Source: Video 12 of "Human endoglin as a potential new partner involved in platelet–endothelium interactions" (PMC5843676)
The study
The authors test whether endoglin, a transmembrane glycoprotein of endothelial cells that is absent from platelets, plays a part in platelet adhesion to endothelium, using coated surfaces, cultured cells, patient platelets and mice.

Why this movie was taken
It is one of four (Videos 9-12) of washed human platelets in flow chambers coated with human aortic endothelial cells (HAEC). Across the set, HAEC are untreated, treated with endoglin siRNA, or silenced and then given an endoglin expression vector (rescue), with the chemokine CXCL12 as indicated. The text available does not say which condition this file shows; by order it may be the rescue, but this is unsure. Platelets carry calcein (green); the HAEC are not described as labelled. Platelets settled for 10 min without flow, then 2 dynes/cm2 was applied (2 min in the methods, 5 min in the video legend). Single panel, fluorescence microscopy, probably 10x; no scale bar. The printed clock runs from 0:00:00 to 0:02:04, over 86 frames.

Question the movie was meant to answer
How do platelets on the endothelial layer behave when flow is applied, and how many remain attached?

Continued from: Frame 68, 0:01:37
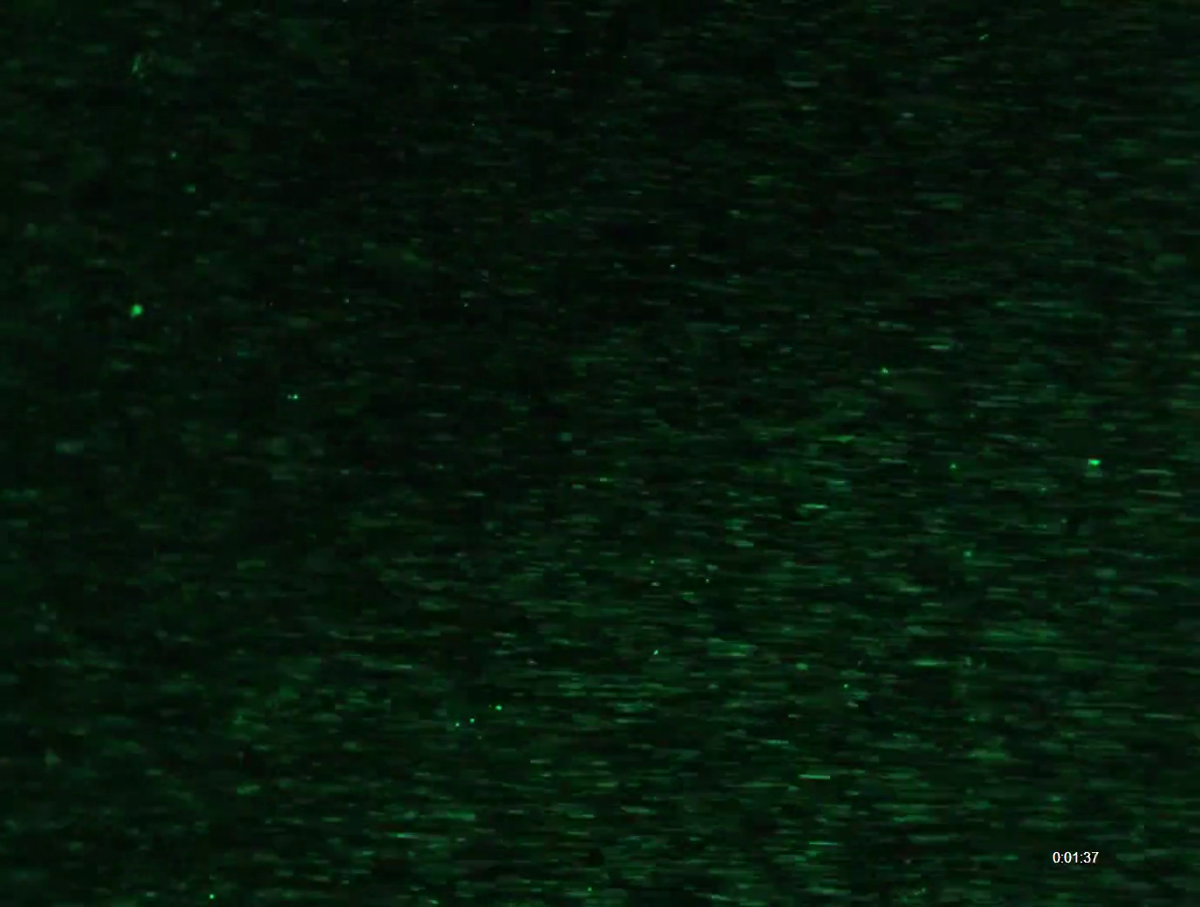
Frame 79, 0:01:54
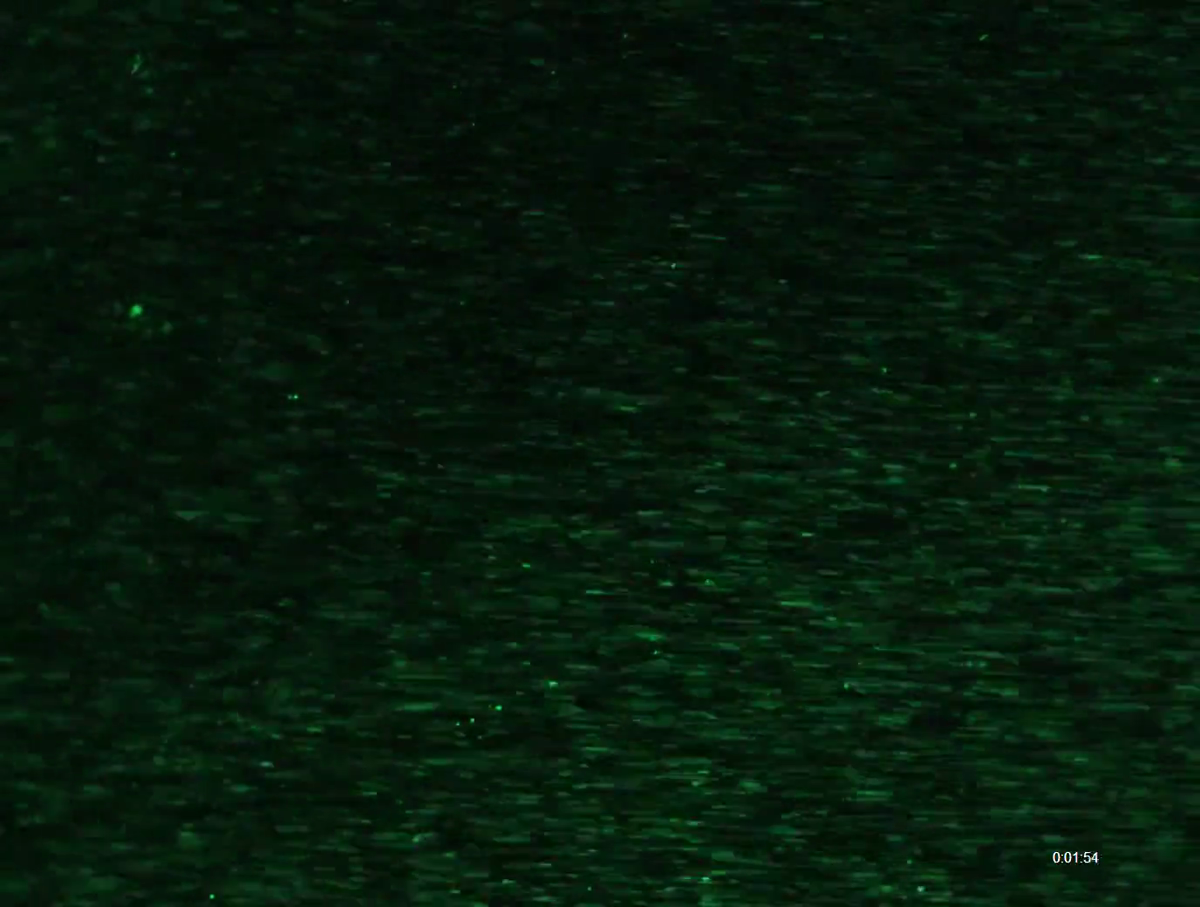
Most of the surviving platelets hold their places for another 17 s, but detachment has not ended. One upstream single, bound for at least half a minute, dims at about 100 s and is gone by 102 s. The creeping platelet moves less than one more width and then stops, so it has found a hold again. The bright body, the close pair, the main members of the small cluster and several scattered singles show no clear creep, although one cluster member is dimmer at 114 s. Many of these have kept their positions since at least 81 s, so their bonds either last or are replaced as fast as they break; the movie cannot tell which.

The bright, elongated body seen at 97 s is a passer-by: a similar bright body lies progressively farther downstream at 99, 100 and 102 s, covering about two-thirds of the field without stopping, and it is gone by about 103 s. Another bright point, beside the cluster only at 114 s, cannot yet be called a capture.

In this interval the bound platelets show no sustained growth into larger aggregates, despite the dense traffic past them. In thrombi, adherent platelets recruit others through released ADP and thromboxane and through fibrinogen bridges. Here flow probably dilutes those signals, and washing removes most plasma fibrinogen. Endoglin's contribution is still unresolved.

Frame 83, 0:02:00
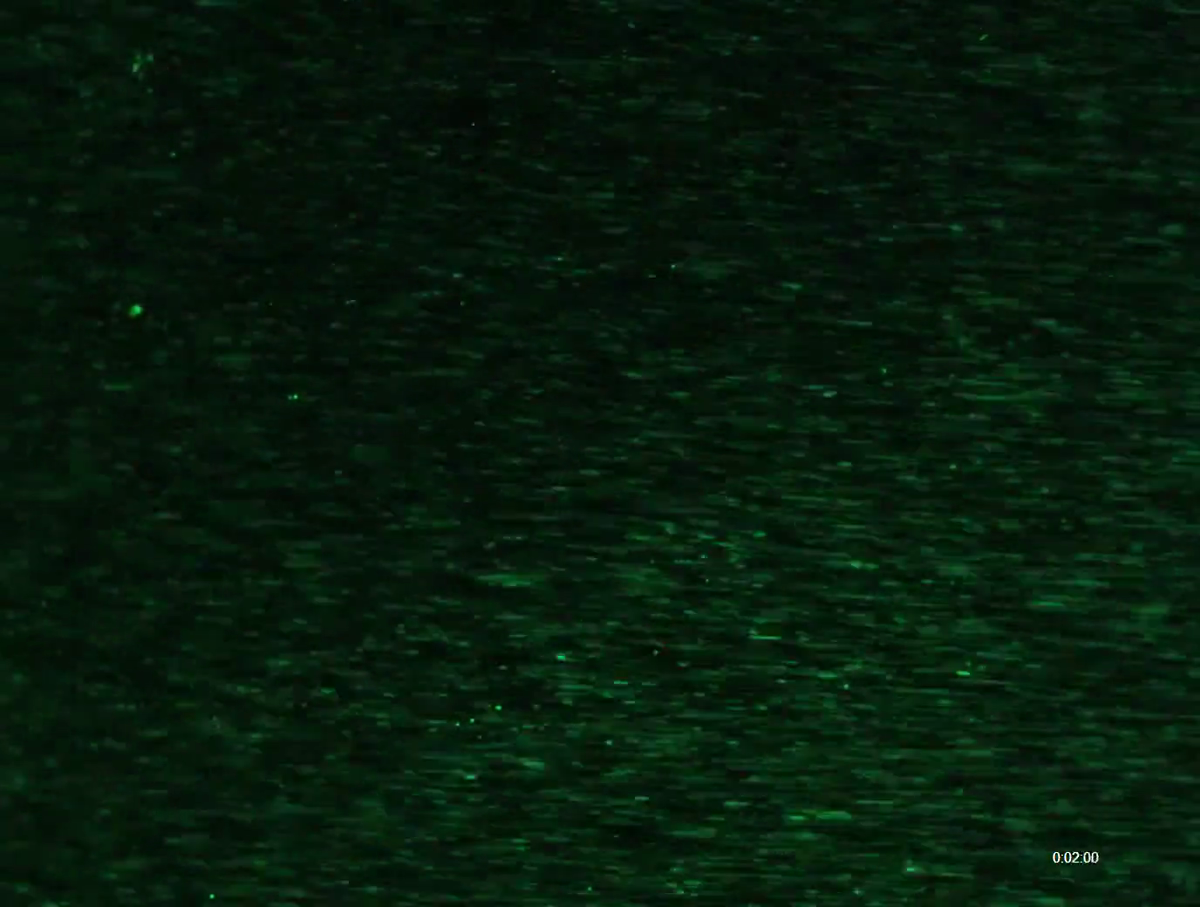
The endothelium keeps the same sparse set of platelets for another six seconds, with no detachment or creep that I can confirm. The bright body, the close pair, the small cluster and several scattered singles stay in place while others stream past. The cluster member that looked dim at 114 s is clear again at 120 s, so it was probably masked by traffic rather than peeling away. The bright point beside the cluster at 114 s is gone and was not a lasting capture.

Survivors sit in pairs and loose groups as well as singly, and about a quarter lie within a few platelet widths of another, more than a random scatter would give. Adhesive strength therefore probably differs between sites or between platelets. Patches of endothelium may present more ligand, possibly endoglin, or one bound platelet may help to slow the next. Some platelets may simply be more strongly activated, although that alone would not group them. Small gaps in the cell layer could also expose matrix proteins that platelets grip without endoglin. With the endothelium unlabelled, the movie cannot distinguish these possibilities.

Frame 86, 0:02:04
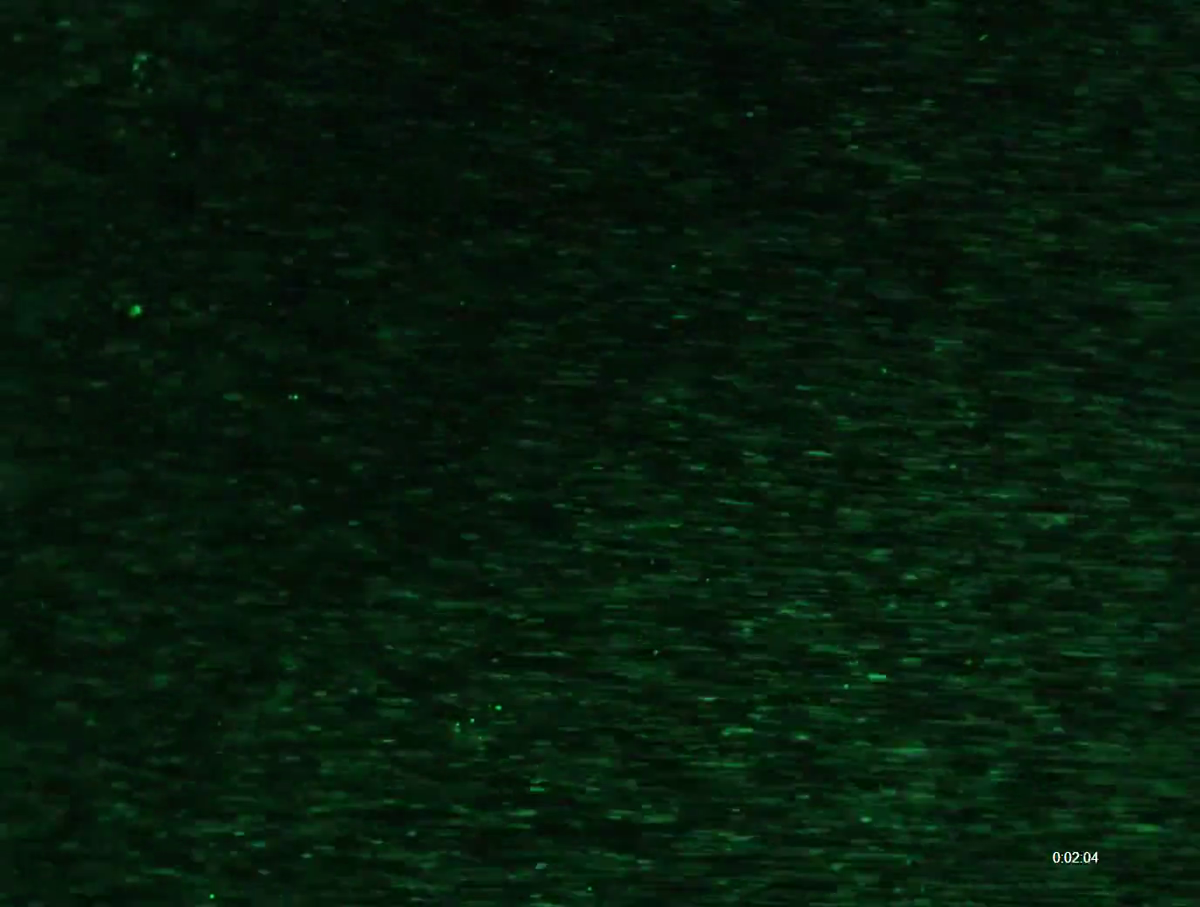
The endothelium ends the recording with its sparse bound population intact. The bright body, the close pair, the small cluster and many followed singles keep their places through the last four seconds, while other platelets keep streaming past with no confirmed capture. One dim single is hard to find at 124 s, but passing traffic may be hiding it.

Of the more than four thousand platelets that settled in view, roughly forty platelets or small bodies can be recognised as bound, or about one percent. This is probably a lower estimate, because transit streaks hide dim platelets and no clear wash-out follows. It is also not simply what remains of the settled layer: most visible losses came in the first seconds, but since then a few platelets have been caught and a few lost, so the number has stayed roughly level.

Settling therefore gave contact to many but load-bearing adhesion to very few. Whether endoglin supports this residue needs comparison with the control and silenced layers; this movie alone cannot show it.

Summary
Platelets stay on endothelium under flow only if their bonds to it, probably integrin-mediated, can bear the drag. At 0 s more than four thousand calcein-loaded platelets lay on or just above the endothelial cells, held largely by gravity. By 1 s nearly the whole layer was sliding downstream; it was smeared by about 7 s and streaming by 10-13 s, leaving a sparse, sharp minority. Platelets kept streaming past, fewer at about 36-39 s, then in longer streaks from about 42-48 s, so free platelets never fully cleared.

The bound set then turned over slowly. A bright body was caught at about 6 s, a single at 12 s and another at 37 s, and all three held to the end; the bright body also brightened by half at 39 s, probably as more platelets joined it. The brightest body, probably a small aggregate, crept between 18 and 24 s, held, slipped again at 48-51 s and left at 60-61 s, when three singles also let go. Another single crept from 74 s but stayed attached, and others detached at about 48, 88, 91 and 102 s.

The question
Partly answered. Almost all platelets are swept off within about 13 s; a few stay, with rare captures, creep and late detachment, and steady rolling was not evident. The 0 s frame gives the baseline, 1-13 s the release, 6-12 and 37 s the captures, 18-24 and 74-97 s the creep, and 60-63 s the main late loss. About forty platelets or small bodies can be recognised as bound at the end, about one percent of those that settled, probably a lower estimate because streaks hide dim platelets and there is no wash-out. Counted the same way, Videos 9, 10 and 11 end with about 30, 84 and 18. This movie would then fit a partial rescue if the files follow the order in the legend, but the conditions are not stated per file, platelet loads differ, two of the others begin with platelets already streaming, and each is one field. A review by other means known reports that endothelial endoglin binds platelet integrins αIIbβ3 and α5β1 and helps adherent platelets resist detachment (PMC6363663); this movie alone cannot test that.

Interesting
First, arrest was often provisional. The brightest body crept, stopped for over 20 s, slipped and was lost, while a single crept about four of its widths and found a new hold. Attachments may re-form under drag before failing or settling. The creep is clear, as neighbours stayed still; its cause is not. Faster imaging with membrane dye and integrin blockade could separate tethers from bond turnover.

Second, survivors are grouped more than random scatter predicts, and the small cluster was partly assembled during flow, with members caught at 12 and 37 s beside one bound from the start. They lie a few platelet widths apart, so ligand-rich patches or gaps exposing matrix seem at least as likely as direct platelet-platelet bonds. Confidence is moderate, with few platelets. Endoglin, VE-cadherin and matrix stained afterwards would test this.

Third, lasting capture from flow is real but rare, despite dense traffic. Contact may be too brief, or most passing platelets may not touch the wall. Sharpening focus upstream could mimic captures, so only sites that were clearly empty before are trusted. Varying settling time, perfusing differently dyed platelets, and ending with platelet-free buffer would distinguish these.

